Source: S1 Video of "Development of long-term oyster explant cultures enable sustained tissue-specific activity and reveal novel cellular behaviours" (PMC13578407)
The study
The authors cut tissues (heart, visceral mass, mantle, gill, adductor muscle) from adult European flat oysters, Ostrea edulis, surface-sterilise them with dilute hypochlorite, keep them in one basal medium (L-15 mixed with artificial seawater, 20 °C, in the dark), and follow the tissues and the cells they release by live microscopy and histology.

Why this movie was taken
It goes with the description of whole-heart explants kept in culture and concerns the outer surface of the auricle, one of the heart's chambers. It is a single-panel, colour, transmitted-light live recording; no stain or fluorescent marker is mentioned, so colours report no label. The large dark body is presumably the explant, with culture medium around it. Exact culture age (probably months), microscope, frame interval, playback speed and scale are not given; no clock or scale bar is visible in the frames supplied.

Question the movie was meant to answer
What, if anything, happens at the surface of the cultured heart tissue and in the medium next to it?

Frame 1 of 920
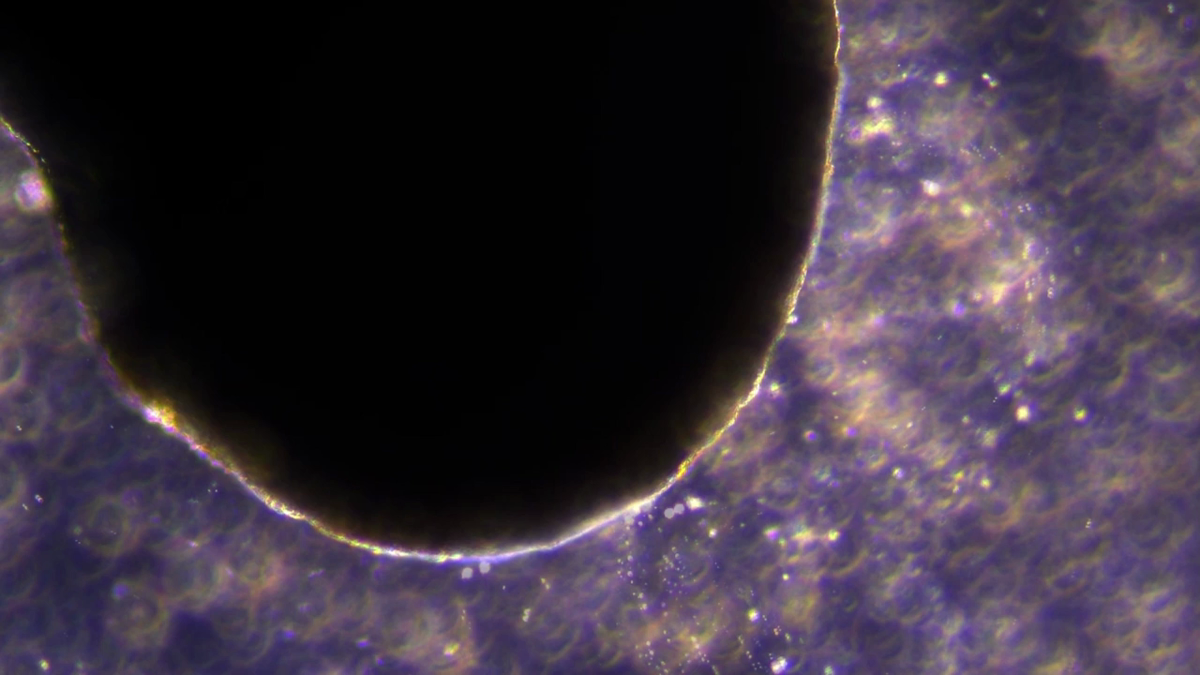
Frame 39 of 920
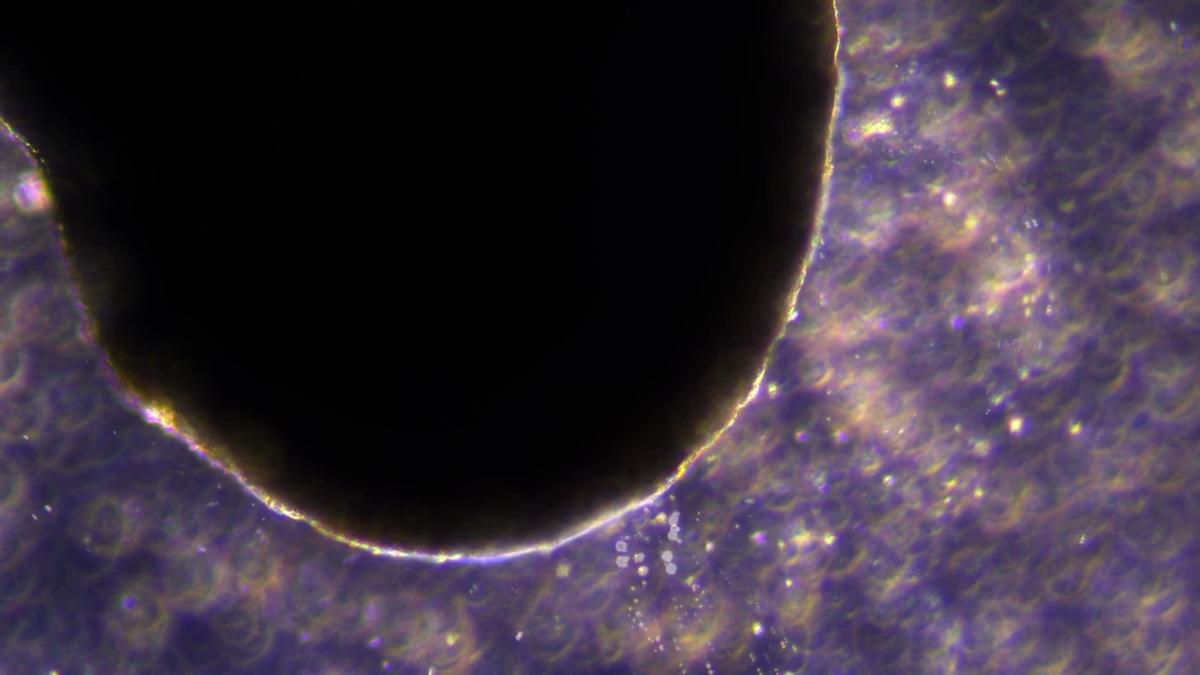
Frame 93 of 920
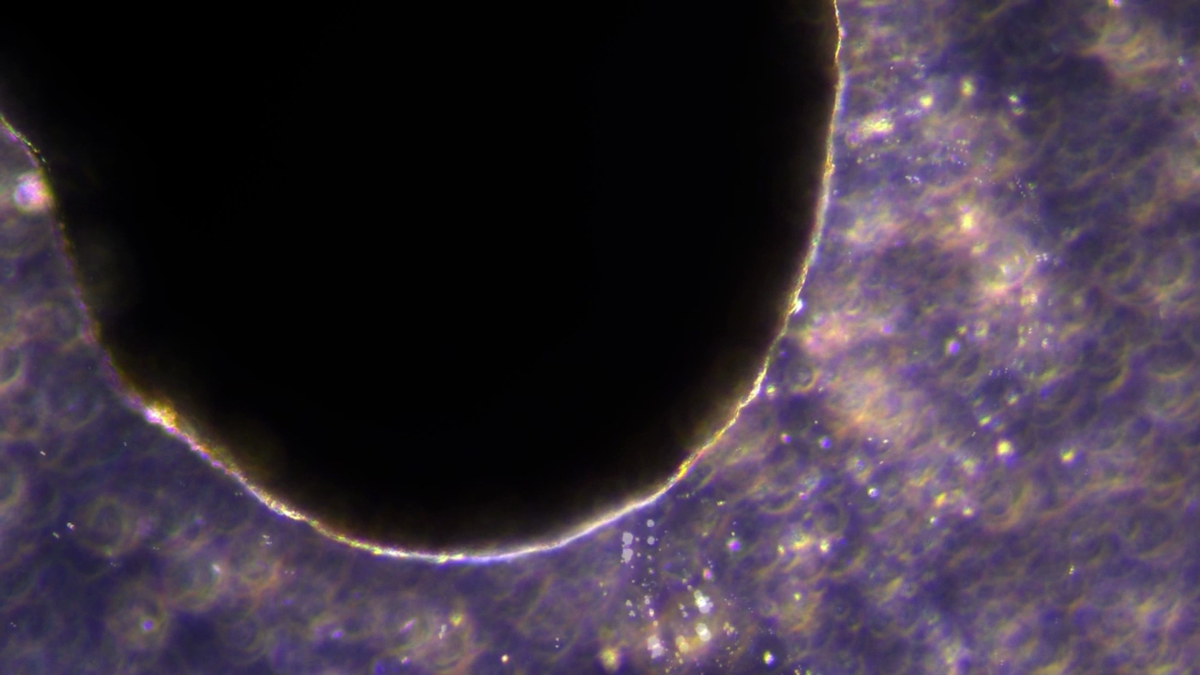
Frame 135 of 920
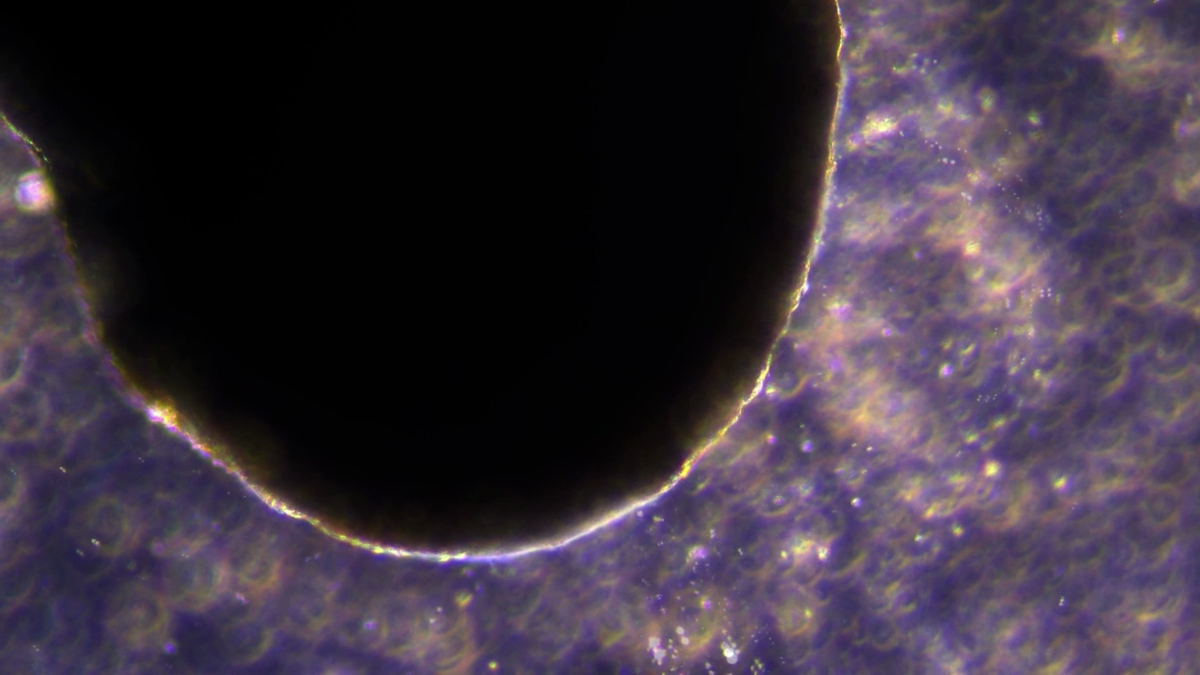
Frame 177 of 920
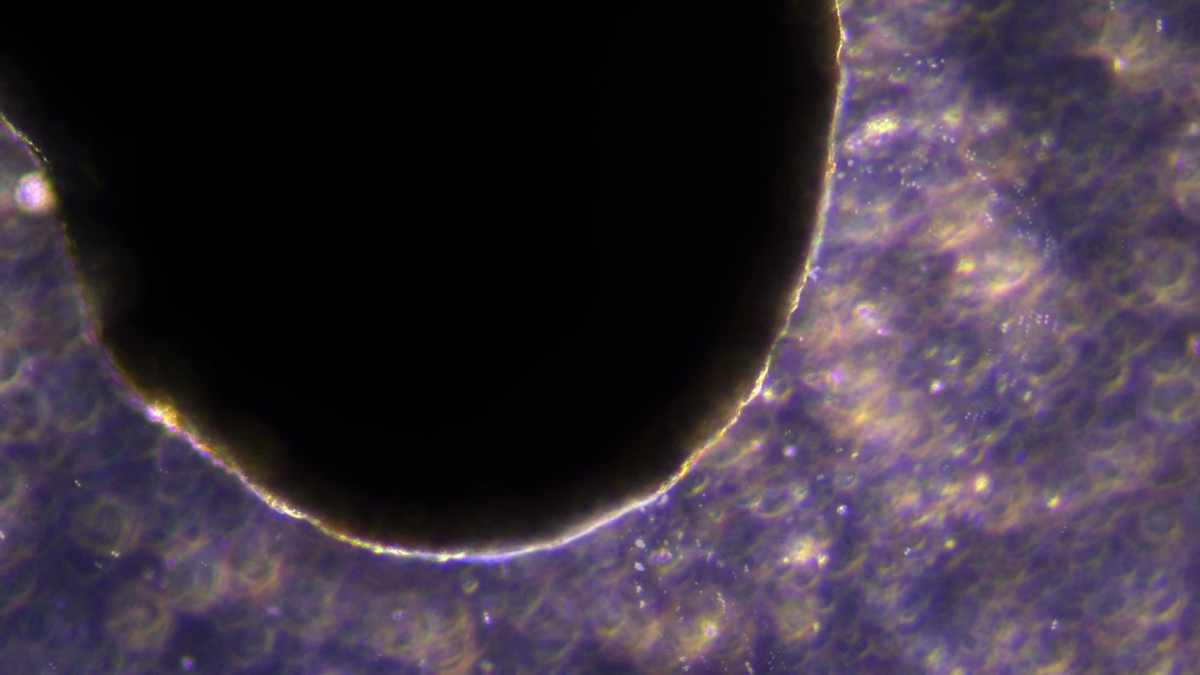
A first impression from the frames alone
A motionless, intact auricle wall sits in a sustained, wall-organised circulation. Seen: free bodies leave in a stream off the lower margin from start to end, and others rise, arc outward and return beside the flank, while the wall keeps its outline and does not contract. Known: ciliated epithelia move fluid along their surface, and bivalve gill cilia can keep beating in culture. Inference: the auricle's outer epithelium may stay alive and ciliated and pump medium without any heartbeat. No cilia are resolved. Convection, or a ciliated contaminant on the wall, remains possible.

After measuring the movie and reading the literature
Cultured oyster heart stirs water with surface cilia
In one movie of one cultured oyster auricle, the surrounding medium moves in a steady whirlpool and a jet that leaves the wall; the source paper already cites this movie as showing beating cilia on that surface, but no test here shows that cilia cause this flow.

What cannot be tested comes first. No movie offers an inhibitor, a fixed auricle, a dummy or a lamp-off control, and no cilium is resolved. The cause of the flow is therefore inferred, from one explant in one movie.

The flow itself is real. The file holds 67 exposures, each repeated. Of 408 local flow vectors, 295 agree between the movie's halves and 113 do not; shuffled exposures almost never reproduce the real vectors. A whirlpool sits on the right flank, with bodies falling on its outer side and mostly rising next to the wall, opposite to the first description. Beside the upper flank wall, 8 of 12 windows go up, 3 are flat and 1 stable window goes down; lower on the flank, 9 of 9 go left. A jet leaves the lower margin in 6 of 6 windows and slows outward, but its wall-most window is unstable, leaving a secure decline from 34 to 18 pixels per exposure. A left-hand stream is seen only away from the wall. Regional speeds hardly change through the movie.

'Motionless' is wrong. All 5 wall patches sway together by about one pixel, four times; most of the 7 surrounding patches do not, though one reaches 0.53 pixel. A known sideways shift was recovered in all 6 surroundings tested. The outline changes width little, so this is mainly rocking. Its origin, an off-frame heartbeat or a loose explant, is undecided. Tracked bodies do not speed up and slow down with it, but sensitivity was not tested and the jet was largely untracked. The claim of pumping without a heartbeat therefore goes too far; a circulation not visibly paced by one fits better.

Cilia remain the best explanation, mainly because the paper says so: much of the cultured auricular surface becomes lined with motile cilia, some regions stay bare, and this movie is cited. Convection fits a narrow wall jet poorly, and ciliate contaminants are reported almost only in the first days. A spinning microtissue in another movie is suggestive, but its surrounding orbits were seen by eye and not measured.

The central inference is thus the authors' own result. Left over are the flow layout and the sway, which I did not find in the passages read; figures could not be opened. Surface stretches beating in different directions are possible, but bare patches or simple recirculation are not excluded. Wall vortices from cilia are known in coral, and differently directed ciliary domains in mouse brain. Fast bodies appear twice in one exposure, so counts in the jet mislead. Interest is low to modest.

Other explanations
1. Thermal or evaporative convection, about 4%. For: a black body under a lamp, and no lamp-off test. Against: a narrow jet starts at the wall and slows outward, though its wall-most window is unstable.
2. Ciliate contaminant on the wall, about 3%. For: unidentified ciliates occur in some cultures. Against: almost exclusively in the first days, and contaminated cultures were discarded; none was recognised in frames viewed, but no detection test was run.
3. Heartbeat pumping, about 3%. For: rhythmic sway is real. Against: flow is one-way and steady, and normalised track speed has 0.001 amplitude at that rhythm against 0.014-0.031 in several nearby bins. Limits: no injected-modulation control was run and the fast jet was largely untracked, so pulsing of the jet is untested.
4. Stage or camera shake as the cause of the SWAY, about 5%: surrounding patches do not share it, and an injected x shift was recovered.
5. Origin of the sway: off-frame ventricle beat, or a loose explant rocked by cilia. Undecided without a clock; the paper gives 1.82 bpm before and 13.90 bpm after medium change.

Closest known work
PMC13578407 (opened, nearest): the same movie, with motile cilia on the cultured auricle already reported. What is left: the flow layout and the sway of this one explant.
PMC7200650 (opened): coral surface cilia make vortices that disappear when cilia are arrested; same kind of wall vortices in a normally ciliated tissue, with the control missing here.
PMC11870595 (opened): mouse brain ventricle wall, where locally coordinated ciliated domains give neighbouring microflows in different directions; nearest to the differently directed stretches proposed here.
PMC7616087 (opened): mosaic ciliated Xenopus skin, where cilia bundles act as active vortices but overall flow runs head to tail.
PMC5799192 (abstract opening only): swirls set by cilia organisation in human bronchial cultures.
PMC13227356 (abstract opening only): cilia of serous cells in human pericardium.
My searches found nothing on ciliary flow around a bivalve heart.

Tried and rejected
Greedy tracking failed in the fast jet and was replaced by ensemble correlation. A threshold edge trace was too crude for wall motion and was replaced by patch registration with an injected x shift. Near-wall vectors on the lower and left wall were rejected: several shuffled pairs gave the same or mirrored displacement, or peaks sat at the edge of the excluded zero-shift zone (about 4 px); some flank vectors share that weakness. Two windows left of the jet (600,560 and 570,620) were incoherent. Ring correlation in mmc4 missed visible orbits. Not run: injected speed modulation, jet pulsing, a detection test for contaminants. Physical speeds and beat rate were not calculated because clock and scale are missing.

